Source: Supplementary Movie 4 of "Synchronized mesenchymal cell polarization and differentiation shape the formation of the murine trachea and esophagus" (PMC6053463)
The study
The authors measure how the trachea changes in length and diameter in mouse embryos, and use mutants to test what the secreted signal Wnt5a, its receptor Ror2, smooth muscle and cartilage do in this.

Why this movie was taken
To watch smooth muscle (SM) cells live beside epithelium, outside the embryo. Tracheas from E12.5 Tagln-Cre; R26R-mTmG embryos, control or Wnt5a-/-, were digested to single cells and cultured together in Matrigel, where epithelial cells form spheres. SM cells are green (membrane GFP, switched on by Tagln-Cre); epithelial cells are red (membrane tdTomato). In the Wnt5a-/- culture both cell types come from the mutant. The two conditions play one after the other: a title card "Control" comes first, and the later part is labelled "Wnt5a KO". Imaging began on culture day 3, by two-photon microscopy, every 1 h for 24 h according to the methods; z-step 2 µm. The first and last frames show no clock or scale bar.

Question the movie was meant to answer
How do SM cells behave over time around an epithelial sphere, with and without Wnt5a?

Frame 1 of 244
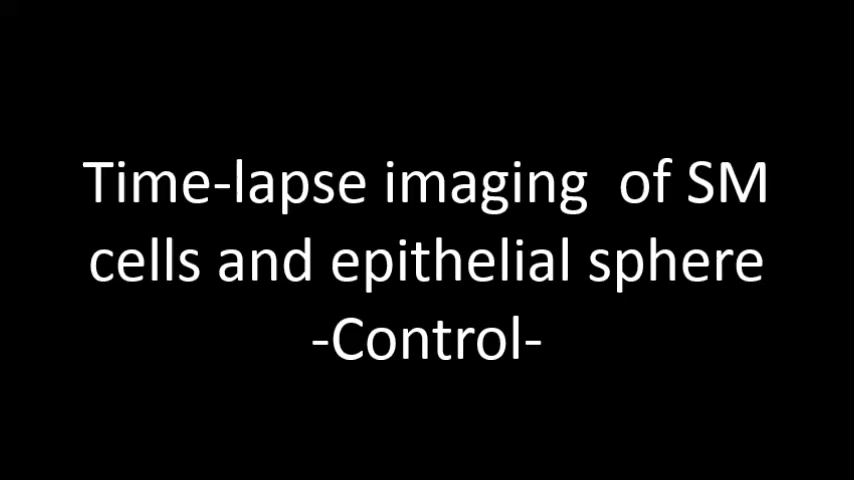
The system is the embryonic mouse trachea, taken apart and allowed to rebuild its simplest partnership: an epithelium and the smooth muscle (SM) beside it. In the embryo, the epithelium forms a tube, and SM cells differentiate from the surrounding mesenchyme along its dorsal side, where they align around the circumference. Epithelial signals are known to help induce and pattern this muscle. Wnt5a, acting through Ror2, commonly works without β-catenin, steering cytoskeletal polarity and directed movement in other tissues.

In this culture, dissociated epithelial cells reassemble into spheres in Matrigel, so any order the SM cells show around them must arise from local cues rather than the original anatomy. Tagln-Cre switches SM cells to membrane GFP, while unrecombined cells keep membrane tdTomato; non-muscle mesenchyme would therefore share the epithelial label, and the sphere's shape must help identify it. The test is whether SM cells approach, orient toward or wrap the sphere, and whether that changes without Wnt5a. Because both cell types are mutant in the second culture, it cannot show which one must supply or receive the signal.

This frame is only the "Control" title card, so no cells are visible and their starting state on culture day 3 cannot yet be judged.

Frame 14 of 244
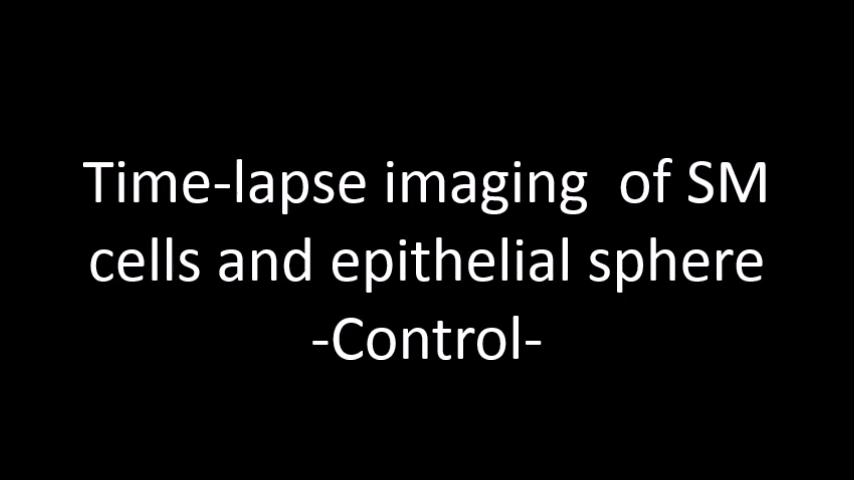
No SM or epithelial cells have come into view yet: the control title card is still showing, so this interval carries no biological time and says nothing about how the cells behave. The 244 movie frames therefore cannot be read as 244 hourly time points, since the methods give only about 24 h of imaging per condition.

When the control culture appears, its first view will already be a day 3 state. Any contact or alignment between SM cells and the sphere at that point could have arisen during the unfilmed days, so only changes seen from then on can show SM cells actively moving, reorienting or extending along the epithelium.

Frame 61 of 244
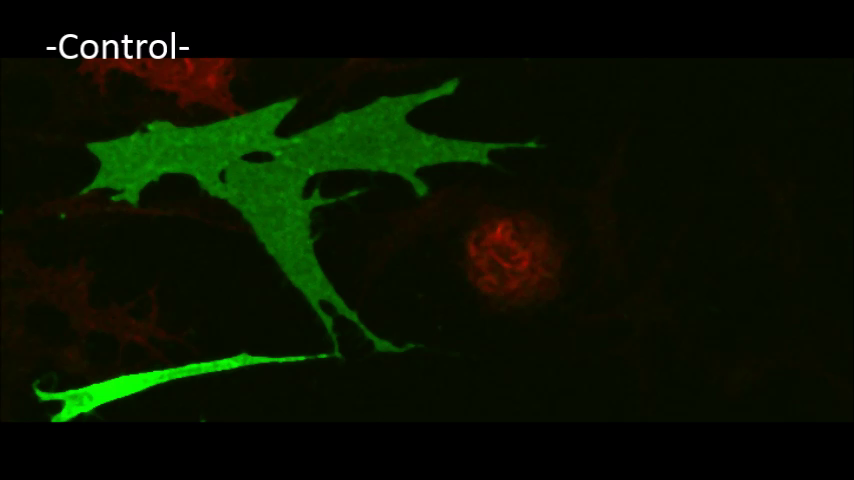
The control SM cells are well spread and actively probing their surroundings, but in this view none wraps the epithelial sphere. A group of probably three broad, flat SM cells meets edge to edge, with small gaps where their borders have not sealed. Tapered arms and fine branches extend outward, several of them on the side facing the sphere, yet they stop short of it by more than half a sphere diameter. A separate spindle-shaped SM cell reaches its tip to the group's lower arms. Such shapes suggest actin-driven protrusion, with adhesions holding the tips while contractile tension draws the edges between them into concave arcs.

The compact, round tdTomato body is the likely epithelial sphere; the spread, branched tdTomato cells elsewhere are probably unrecombined mesenchyme, as cautioned earlier. Faint tdTomato processes of the same kind also flank the sphere, one of them lying between it and the SM group. The space the SM cells face is therefore not empty: a mesenchymal cell could carry, block or supply the cues that reach them.

Because the previous view was a title card, this shows a state rather than a movement. Arms facing the sphere could reflect attraction or undirected spreading; whether they advance, and along what path, will help separate these.

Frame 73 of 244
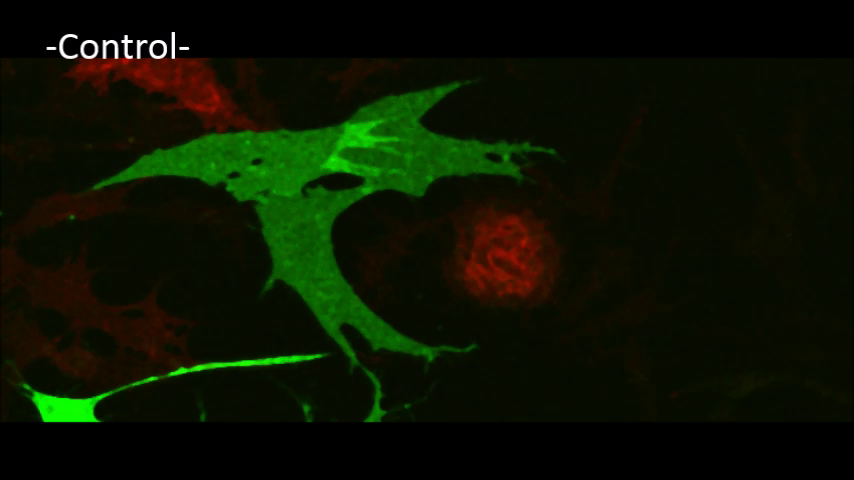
The control SM cells are reshaping into an arc partly around the epithelial sphere, without yet touching or enclosing it. The fine side branch facing the sphere is gone, and that side is now a broad, smooth concave margin that has moved toward the sphere. The lower arm reaches further under the sphere while the upper arm holds its place above it. Contractile actin between adhered arms could produce this arc by itself, so it is not yet proof of guidance by the epithelium. Nor is the gap empty: a faint tdTomato cell, probably mesenchyme, spans part of it with branched processes, and the tip of the SM group's upper arm now meets another such process above the sphere.

Within the group, a new bright zone with finger-like edges appears where two SM cells meet, then its fingers lengthen. Membrane GFP about twice as bright as in the rest of the sheet probably marks one cell sliding protrusions over its neighbour, so contact has not stopped movement here. Meanwhile the spindle-shaped cell thins its process and loses contact with the group, as a fine GFP process links the lower arm with the region below. The sphere stays in place, so the remodelling is mostly in the SM cells.

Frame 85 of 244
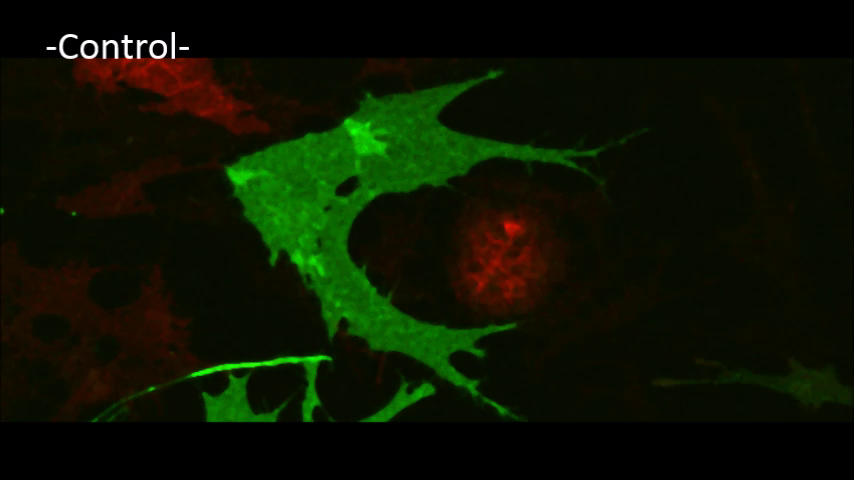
The control SM group is now moving as a polarised unit, pulling in its rear while its front arms advance around the epithelial sphere. The long trailing tail shortens to a blunt corner, probably by adhesion release and actomyosin contraction. Meanwhile the upper arm, which had been holding its place, extends past the sphere and forks, one branch bending toward the far side, and the lower arm reaches further beneath it. The fork opens where the upper arm meets a faint tdTomato process, probably of a mesenchymal cell. Contact with that cell could therefore help set the arm's path. The SM cells still leave a gap to the bright sphere, partly occupied by tdTomato cells, so they may follow secreted cues, matrix or these neighbours; migration that happens to pass the sphere would look similar.

Inside the group, the overlap fingers shrink to a narrow seam and then spread again, while new bright overlaps form at other borders. The cells thus seem to shift over one another while staying together. The tether to the SM cell below thins and breaks, and more SM cells spread into view. The sphere stays put; a small ring of tdTomato membrane in it becomes a compact spot, of uncertain meaning.

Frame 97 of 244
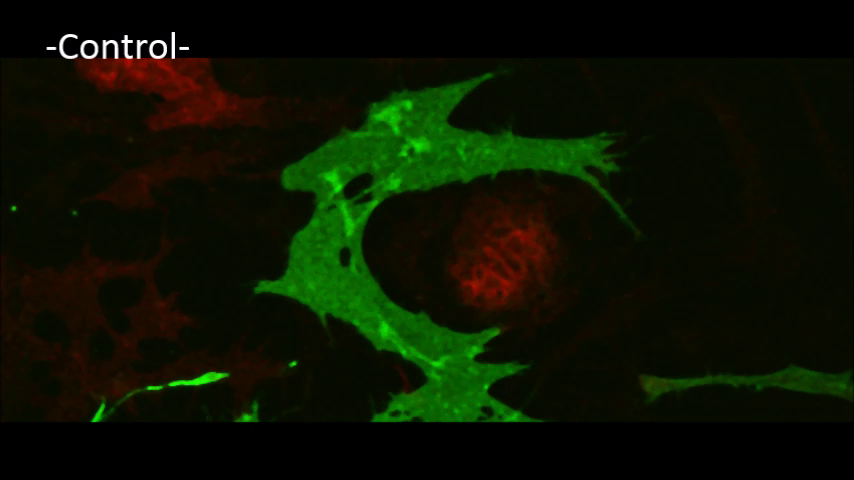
The control SM cells are turning a broad sheet into a narrower curved band that follows more of the epithelial sphere. The rear first becomes scalloped between anchored points, then its upper corner rounds up and pulls in while its lower corner stays pointed, as expected if contraction continues while adhesions release one by one. At the front, the forked upper arm thickens into a broad, fringed end, and its lower branch grows into a fine process angled down the sphere's far side. This probe starts where the arm overlaps the faint tdTomato process and then runs beyond it, so a mesenchymal neighbour may have given it a foothold without dictating its whole course. The lower arm's tip retreats slightly, but its base now meets SM cells from below, with overlapping GFP membrane at the join.

The band strains at its middle: gaps widen, leaving thin bridges between the upper and lower cells. A gap to the bright epithelium persists, with diffuse tdTomato signal in it. The curvature suits guidance at a distance, or through cells in between, but proves neither. The sphere's compact tdTomato spot reopens into a ring, then a striped network, so it was no lasting structure.

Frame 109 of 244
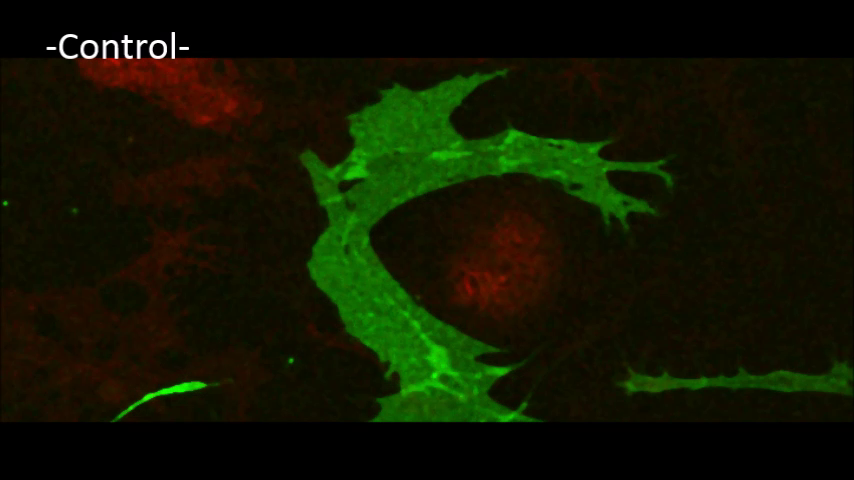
The control SM cells are pulling up their rear and packing into a slimmer band around the epithelial sphere, while the front trades a thin probe for a broader protrusion. The lower rear corner first stretches into a sharp point, then lets go, leaving a blunt, convex edge, as expected when tension outlasts the last adhesion. The upper arm first lengthens into two fine branches. The outer one holds and forks, while the one angled down the sphere's far side shortens into a wider, fringed lobe, probably as branched actin fills in behind an exploratory process.

The strained middle did not tear: its gaps change shape and mostly shrink, so SM cells kept or renewed their contacts. Bright GFP seams now run lengthwise along both arms, probably cells overlapping side by side along the band. That alignment suits a muscle layer, but pulling between the arms could produce it without an epithelial signal. The sphere stays put and uncovered on its far side. Its less distinct tdTomato network comes with a higher background across the whole field, so it need not be a change in the epithelium. For the same reason, the faint tdTomato cells around it can no longer be followed, and their disappearance here does not mean they have left.

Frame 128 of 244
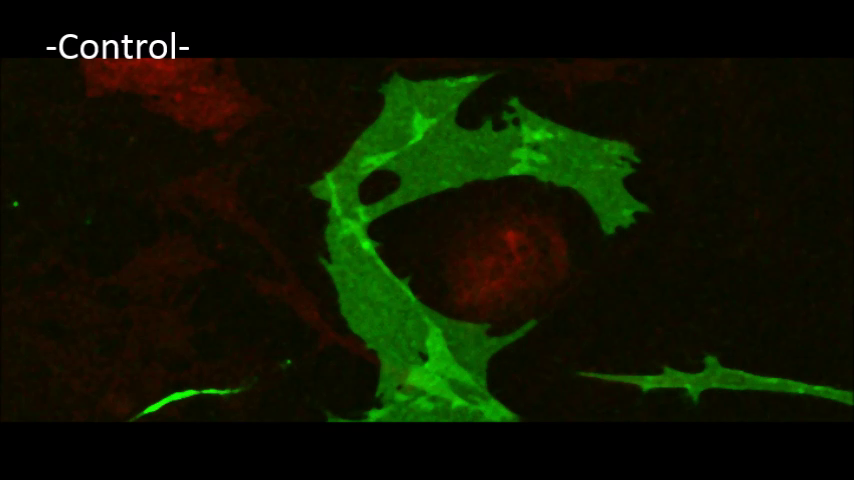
The control SM cells are closing further around the epithelial sphere from both ends. Above it, the outer probe lengthens and then withdraws, while the lobe angled down the far side widens into a ragged front; the arm has committed to the branch that curves around the epithelium. Below it, several short fingers resolve into one process angled up along the sphere's underside, where the gap is now very narrow. Losing the outward branch while keeping the inward one favours guidance by the epithelium, although chance or tension could also select it.

The inner margin of the upper arm sends a fine process toward the sphere and then retracts it. A straight GFP ridge forms along the lower arm's inner edge, probably one SM cell sliding over another. At the bend, a gap opens and rounds up, as expected if its rim is under tension. In the upper arm, the lengthwise seams give way to fingered overlaps across the band, so the side-by-side alignment inferred earlier was not stable there.

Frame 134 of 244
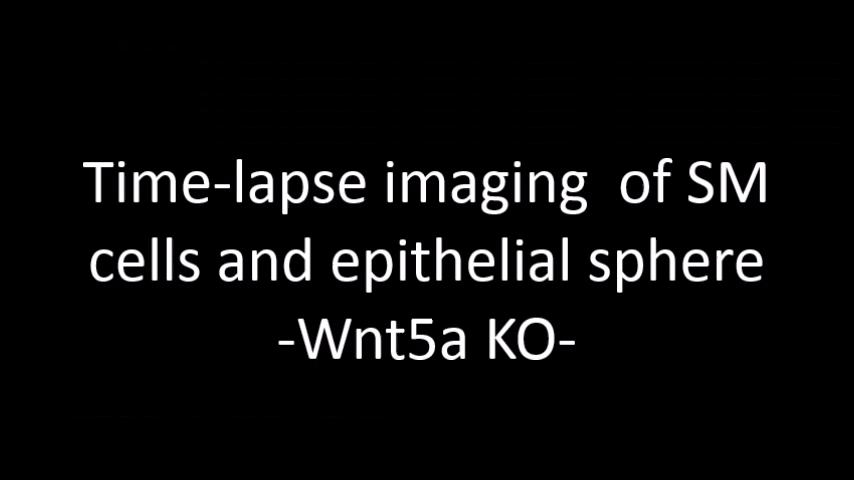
The control culture ends with its smooth muscle (SM) cells curving around the epithelial sphere but not enclosing it: in the last view, the far side is open between the two arms. Those cells could protrude, pull in their rear, stay joined and bend their path along the epithelium, probably separable abilities. Only the Wnt5a-/- title card is showing now, so no biology has passed.

Each ability gives a different prediction for the mutant. If Wnt5a mainly supplies direction, SM cells should still extend and retract arms, but without favouring those that follow the sphere. If it drives motility itself, protrusions and rear retraction should weaken. If it supports cohesion, the group should scatter. Little change would suggest that other cues suffice.

With one control field, and a mutant group that may start at a different distance or density, the change over time will be more telling than the opening arrangement.

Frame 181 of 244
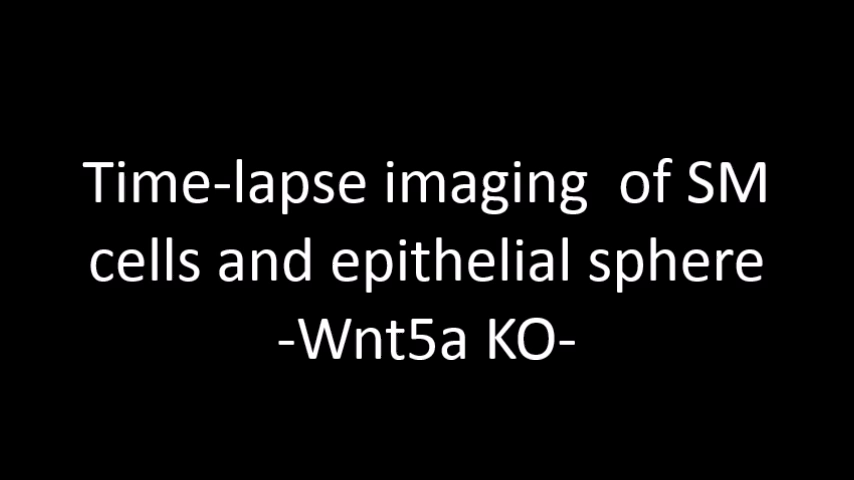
The Wnt5a-/- SM and epithelial cells have not come into view: the mutant title card is still showing, so no biological time has passed and none of the predictions can be tested yet.

As in the control, the mutant's first view will already be a day 3 state. These cells lacked Wnt5a throughout development in the embryo as well as in culture, so a difference in their shape or spacing at the outset could reflect altered SM differentiation or a chance arrangement rather than a present lack of signal. The more direct test is whether the mutant SM cells still extend protrusions, pull in their rear and change position relative to the sphere once imaging begins.

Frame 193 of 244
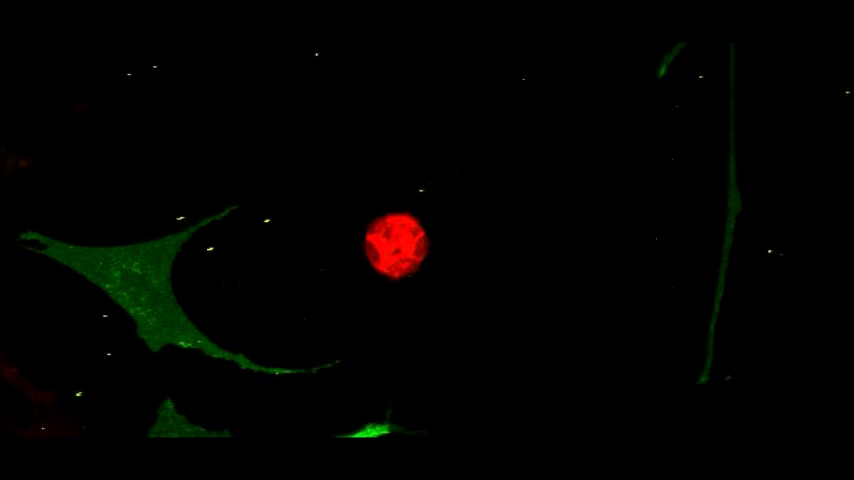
Without Wnt5a, the epithelial cells can still assemble a compact sphere, and SM cells can still switch on Tagln-Cre, spread and extend long processes. The tdTomato network in the sphere probably outlines several tightly packed cells. The nearest SM cell is broad and three-armed, with no clear overlap seams, so it is probably a single cell rather than a joined group as in the control. Two tapered arms flank a smooth concave edge facing the sphere, and the lower arm reaches nearest, though still more than a sphere diameter away. On the opposite side, a very thin SM cell lies stretched past the epithelium without turning toward it. Edges of further SM cells are just visible below.

This is an opening state, not yet a response. The concave edge nonetheless matters: such an arc can form without Wnt5a, probably by tension between adhered tips, which weakens curvature alone as evidence of Wnt5a guidance in the control. The starting conditions are also unequal. The SM cells in view are sparser and farther off, and this sphere has no detectable tdTomato mesenchyme beside it, whereas faint tdTomato cells flanked the control sphere and lay in the path of its SM cells.

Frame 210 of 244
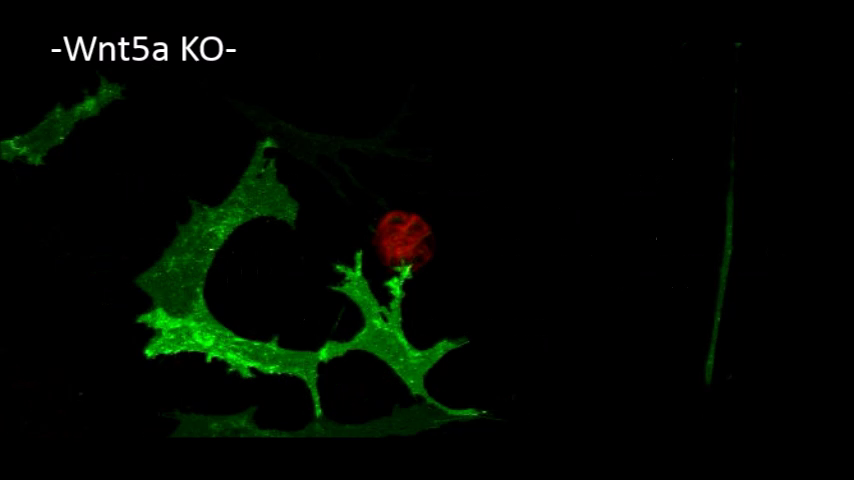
Without Wnt5a, the SM cells are plainly still motile and can reach the epithelium, which argues against Wnt5a being required for movement itself. The three-armed cell pulls in its rear arm and becomes an arc open toward the sphere; its forked upper tip sends a fine branch inward, then fills out into a lobe as that branch shortens. Protrusion, rear release and bending thus all persist.

More SM cells crawl in from below, led by finger-like fronts. One meets the arc cell's lower arm and seems to slide back along it, leaving bright overlapping membrane and a thin tail, so contact neither stops nor scatters them. Another, still joined to it, sends two branched arms toward the sphere, one apparently touching its underside, although depth overlap could mimic contact.

These arms point end-on at the epithelium, whereas control arms ran alongside it. Approach may therefore survive while alignment suffers, but the arc cell still curves, and one newcomer cannot settle this. The thin SM cell on the far side hardly moves. The sphere keeps its place and compact form while its tdTomato signal falls to less than half, mostly before any SM cell reaches it. That fading is not SM masking; bleaching is likely, though loss of epithelial health cannot be excluded.

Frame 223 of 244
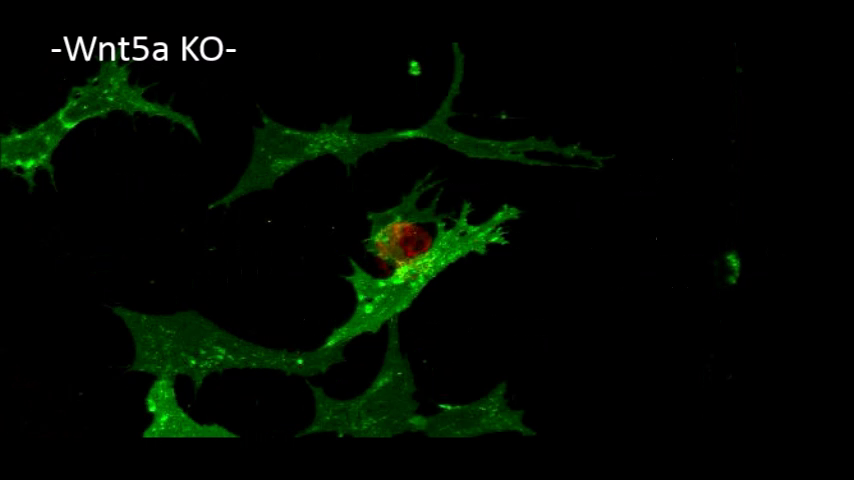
Without Wnt5a, SM cells now reach the epithelial sphere and spread around it until GFP membrane borders most of its outline, so neither approach, contact nor a partial wrap needs Wnt5a here. The two-armed cell first straddles the sphere's underside, then fuller protrusion on one side turns it into a band lying along the epithelium, so the end-on approach was temporary. Its ragged front nevertheless runs on past the sphere instead of bending around it, perhaps a weaker guidance response. From above, an SM process touches the sphere, thickens, then loses its link behind, leaving a fringed SM patch that covers one side of the epithelium and meets the band's side; part of that overlap could be depth projection. The wrap is thus assembled by at least two cells arriving from different directions, rather than by one joined band closing in.

The arc was no stable wrap: it splits into two bodies that draw apart, the upper joining the branched cell above. It was therefore probably two cells rather than the single cell I proposed, although a missed division is possible. The newcomer backs away below. The thin far cell collapses to a short, bright body, by adhesion loss or death.

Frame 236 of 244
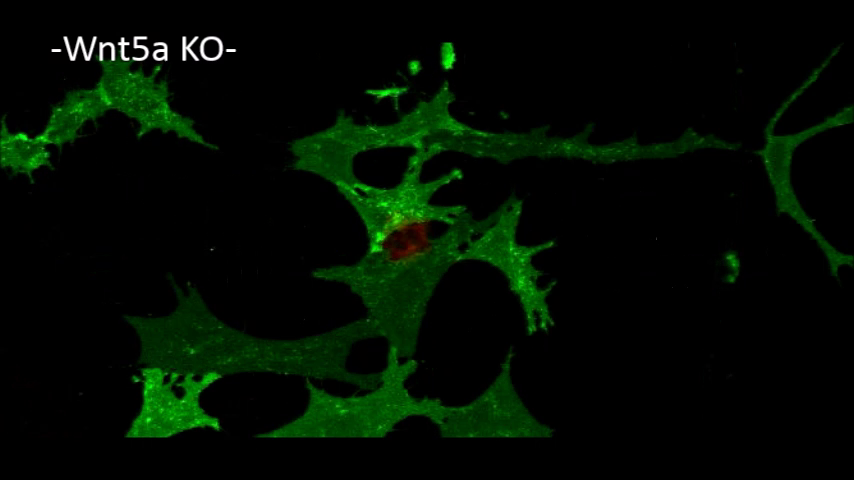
Without Wnt5a, the SM cover on the epithelium is kept while the cells that provide it change. The band cell that lay along the sphere's underside first releases its tail and brightens as it compacts, then crawls past, leaving only a thin tether beside the epithelium. Its front forks, the upper branch shortens, and the lower one becomes a fingered front heading away. This strengthens the idea that its front was not following the epithelial curve, although one cell cannot show that Wnt5a normally supplies that guidance.

Another SM cell moves up from below and spreads broadly beneath the sphere, taking the band cell's place. The patch first thickens into a bright sheet over one side of the epithelium, then joins the upper SM cells through branching bridges. GFP membrane borders most of the sphere throughout, so cohesion, contact and a loose wrap all persist even as partners change. The exposed part of the sphere looks angular because SM membrane covers the rest, and its tdTomato continues the fading that began before contact, so neither shows that the epithelium has been squeezed. Farther off, the long upper process swells into a branched cell body, which then separates and moves away.

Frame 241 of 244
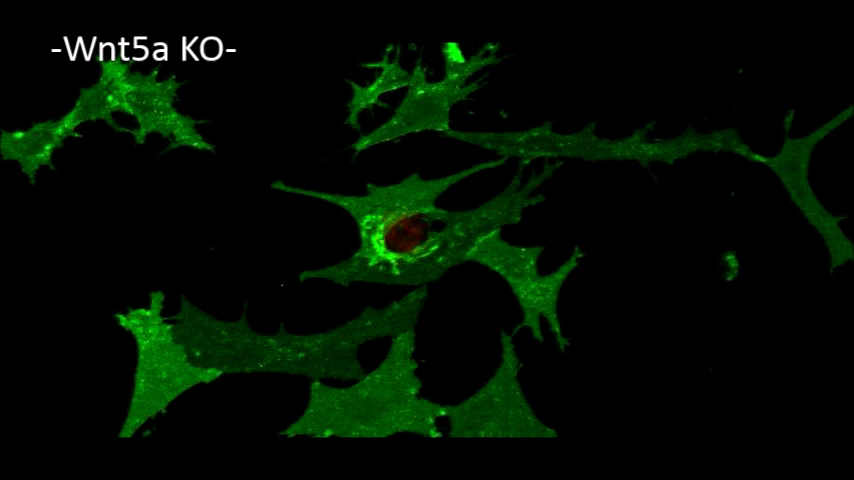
Without Wnt5a, the SM cells keep and tighten their cover around the epithelial sphere. The SM patch above loses its branching bridges to the upper SM cells and spreads into a cell with two long, thin arms. The broad cell beneath releases its downward tail and lengthens past the sphere, probably as contraction frees the rear while its fringed front advances. GFP membrane borders nearly the whole sphere, with a bright crescent along one side, probably from overlapping or folded SM membrane.

The enclosure looks local: membrane hugs the epithelium, but both cells' arms run on past it. This fits poor alignment rather than failed contact, although depth projection could exaggerate the wrap. The former band cell, which I described as heading away, overlaps the lower cell along a bright seam. Farther off, the cell that had separated from the long upper process touches it again through a short bright bridge, so these breaks in contact can be brief. The exposed sphere now looks like a smooth oval, framed by the opening in the SM cover. Its tdTomato is fainter still, so its true size and shape cannot be judged here.

